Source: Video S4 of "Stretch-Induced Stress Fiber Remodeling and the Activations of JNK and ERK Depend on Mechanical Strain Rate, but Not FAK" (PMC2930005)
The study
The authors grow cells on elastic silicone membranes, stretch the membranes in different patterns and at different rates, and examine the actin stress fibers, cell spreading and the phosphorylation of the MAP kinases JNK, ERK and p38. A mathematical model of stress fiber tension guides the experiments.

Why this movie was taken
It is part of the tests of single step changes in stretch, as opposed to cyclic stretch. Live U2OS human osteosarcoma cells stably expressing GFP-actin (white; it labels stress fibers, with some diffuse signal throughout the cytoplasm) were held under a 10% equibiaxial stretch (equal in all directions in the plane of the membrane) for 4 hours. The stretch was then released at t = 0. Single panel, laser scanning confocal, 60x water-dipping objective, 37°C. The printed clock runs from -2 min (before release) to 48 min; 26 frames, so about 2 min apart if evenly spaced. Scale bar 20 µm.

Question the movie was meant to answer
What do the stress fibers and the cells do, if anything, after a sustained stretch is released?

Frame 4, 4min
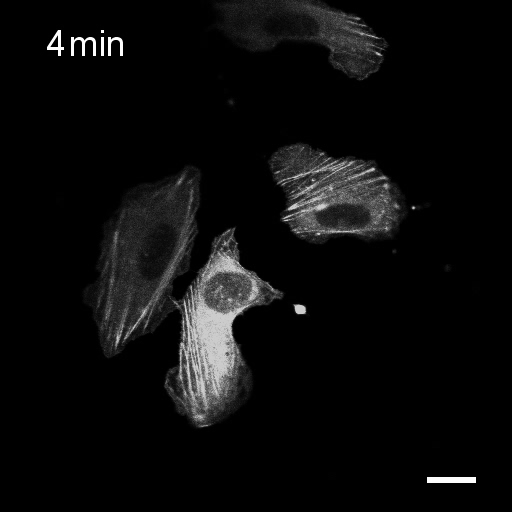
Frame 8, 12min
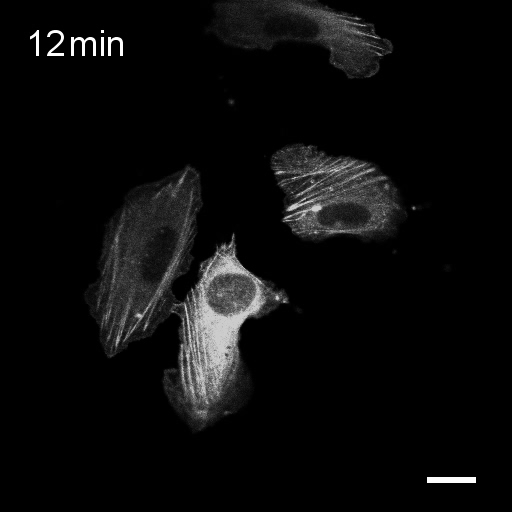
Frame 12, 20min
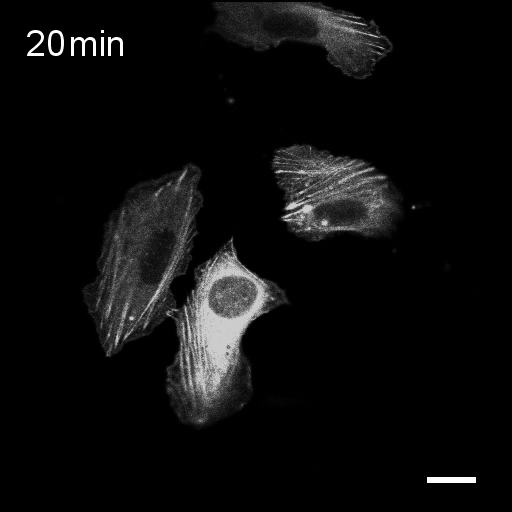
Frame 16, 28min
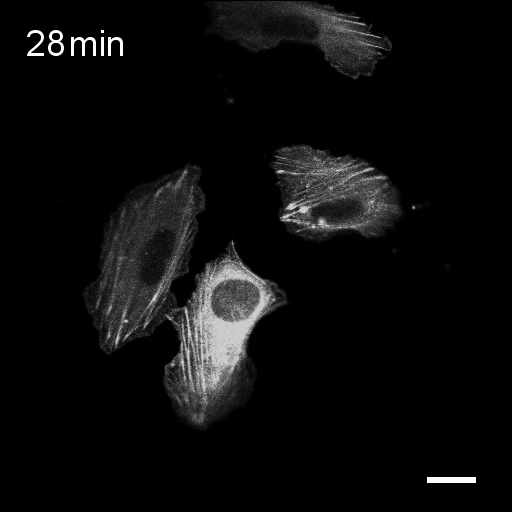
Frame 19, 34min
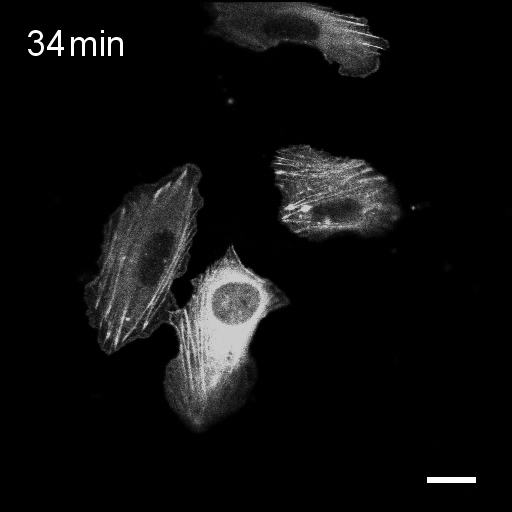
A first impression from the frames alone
Directional replacement of a stress fiber array without loss of the array. The right cell changes from obliquely running bundles to a set running more along the lobe-to-far-edge direction: an edge plaque and new bundle appear, a neighbouring bundle fades, the middle oblique fibers thin and the lower-edge bundle is lost. Equal release in all directions gives no directional cue, so the common direction of turning needs an internal cause such as cell shape, a new adhesion site or migration. In U2OS cells, tension-bearing fibers are kept and others dismantled, so selection by load is a plausible inference.

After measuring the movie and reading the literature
Stress fibers swap anchor partners in one cell
After a sustained stretch is let go, one of four visible bone cancer cells replaces most of the contractile cables in its upper half with cables running about 28 degrees differently, while its outline hardly changes; with one such cell and no unstretched control, the release cannot be named as the cause.

The main limits come first. This is one cell of four, there is no unstretched movie, only one frame precedes release, and actin is the only label. What happened can be measured; why cannot.

Stress fibers are contractile cables anchored at their ends in adhesions. The source paper says that releasing a 4 h stretch causes no significant fiber disassembly and reassembly. That holds for three of four cells in Video S4, which turn by 7 deg or less. It does not hold for the right cell.

In its upper half, mean fiber angle goes from +23 to about -5 deg and alignment stays high. The oblique family fades while a near-horizontal one grows, so this is replacement rather than rotation of a rigid array. A new upper-left plaque brightens by frame 7 and its older neighbour fades. A ridge traced from one lasting right-edge plaque leads to the lower-left plaque in frames 6-14 and to the upper left in frames 22-26. At least one anchor thus appears to exchange partners. Persistence holds for 3 of 5 tracked plaque positions, and only 2 of 6 plaque-pair intensities change cleanly.

The first reader's common direction of turning is wrong. The middle band returns to its angle; the lower region and nucleus turn the other way. The outline axis moves under 3 deg, so a change of shape is not the cause, though fixed shape may guide the outcome.

Imaging contributes something. A third of the turn coincides with three brightness steps, and blur biases the angle the same way. But the observed loss of sharpness corresponds to about 0.6 px of blur, worth under 3 deg. The lower-edge change is less secure.

Is it specific to release? No clean repeat exists in three other movies. One cell under held stretch in S3 changes by 49 deg in its lower half, but with weak alignment and a changing outline. It warns against crediting release, without proving equal rates.

The nearest known result, in U2OS cells, is that new fibers build new adhesions or recycle ones that served other bundles; retention of tensed fibers is also known. What is left is scale and setting, in a single cell. I judge ordinary turnover most likely, at about 65%. The next test is paxillin-labelled cells with a long baseline and held and unstretched controls, scoring each anchor's partner over time.

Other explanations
1. Delayed remodelling triggered by release (about 20%). For: occurs after release; no clean match in 3 other movies. Against: 1 of 4 cells, gradual onset; a cell under held stretch also changes greatly, though that match is weak. Cannot be refuted here.
2. Focal plane or gain change (about 8% as main cause; more likely for the lower edge). For: one third of the turn falls on brightness steps and blur biases the same way. Against: 18.7 deg falls elsewhere, sharpness loss equals about 0.6 px blur or under 3 deg, edge plaques remain in contrast. A true change of optical section cannot be simulated by blur and is not fully excluded.
3. Changing cell shape or migration (about 4%). Against: axis moves under 3 deg, area -6%. Existing shape may still guide: final fibers lie nearer the long axis (gap about 40 to 22 deg).
4. Nucleus dragging the upper fibers (about 3%). Against: it turns the opposite way; it may be coupled to the lower fibers.
Load selection: a mechanism within 1 or 2, untestable without force or myosin data.

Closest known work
Nearest: PMC7877910 (opened, passages). In U2OS cells, new cortical stress fibers form new adhesions or recycle adhesions previously connected to other bundles. Same: plaque birth and partner exchange. Differs: thin fibers mainly below the nucleus, migrating cells, no stretch. Left as new: only the scale, that is half an array of one cell exchanged within about 45 min at nearly constant outline, after equibiaxial release.
PMC4714978 (opened, passages): U2OS; tensed bundles kept, untensed ones disassembled, with labels and force measured; arc-derived.
PMC3933569 (opened, passages): U2OS GFP-actin on collagen gel, uniaxial step stretch; old fibers disassemble from about 20 min, new ones form along stretch. Differs: external direction, and no alignment after step stretch on coated silicone.
PMC2656616 (opened, passages): model with constant turnover, faster when prestretch is released.
PMC7596055 (opened, passages): fibers and nucleus after release of cyclic uniaxial stretch in A549 cells.

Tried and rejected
One common turning direction (rejected). Drift. Outline change as cause. Blur as sole cause. Persistence of both right-edge plaques (withdrawn; one jumps). S3 as a clean repeat (withdrawn; low coherence and outline change). Low-coherence cells (S3 top, S1) not used. Bundle angles just inside the two right-edge plaques come from overlapping windows and are not independent. Searches for array-wide partner exchange in stationary cells found none, but they cover only titles and abstracts.

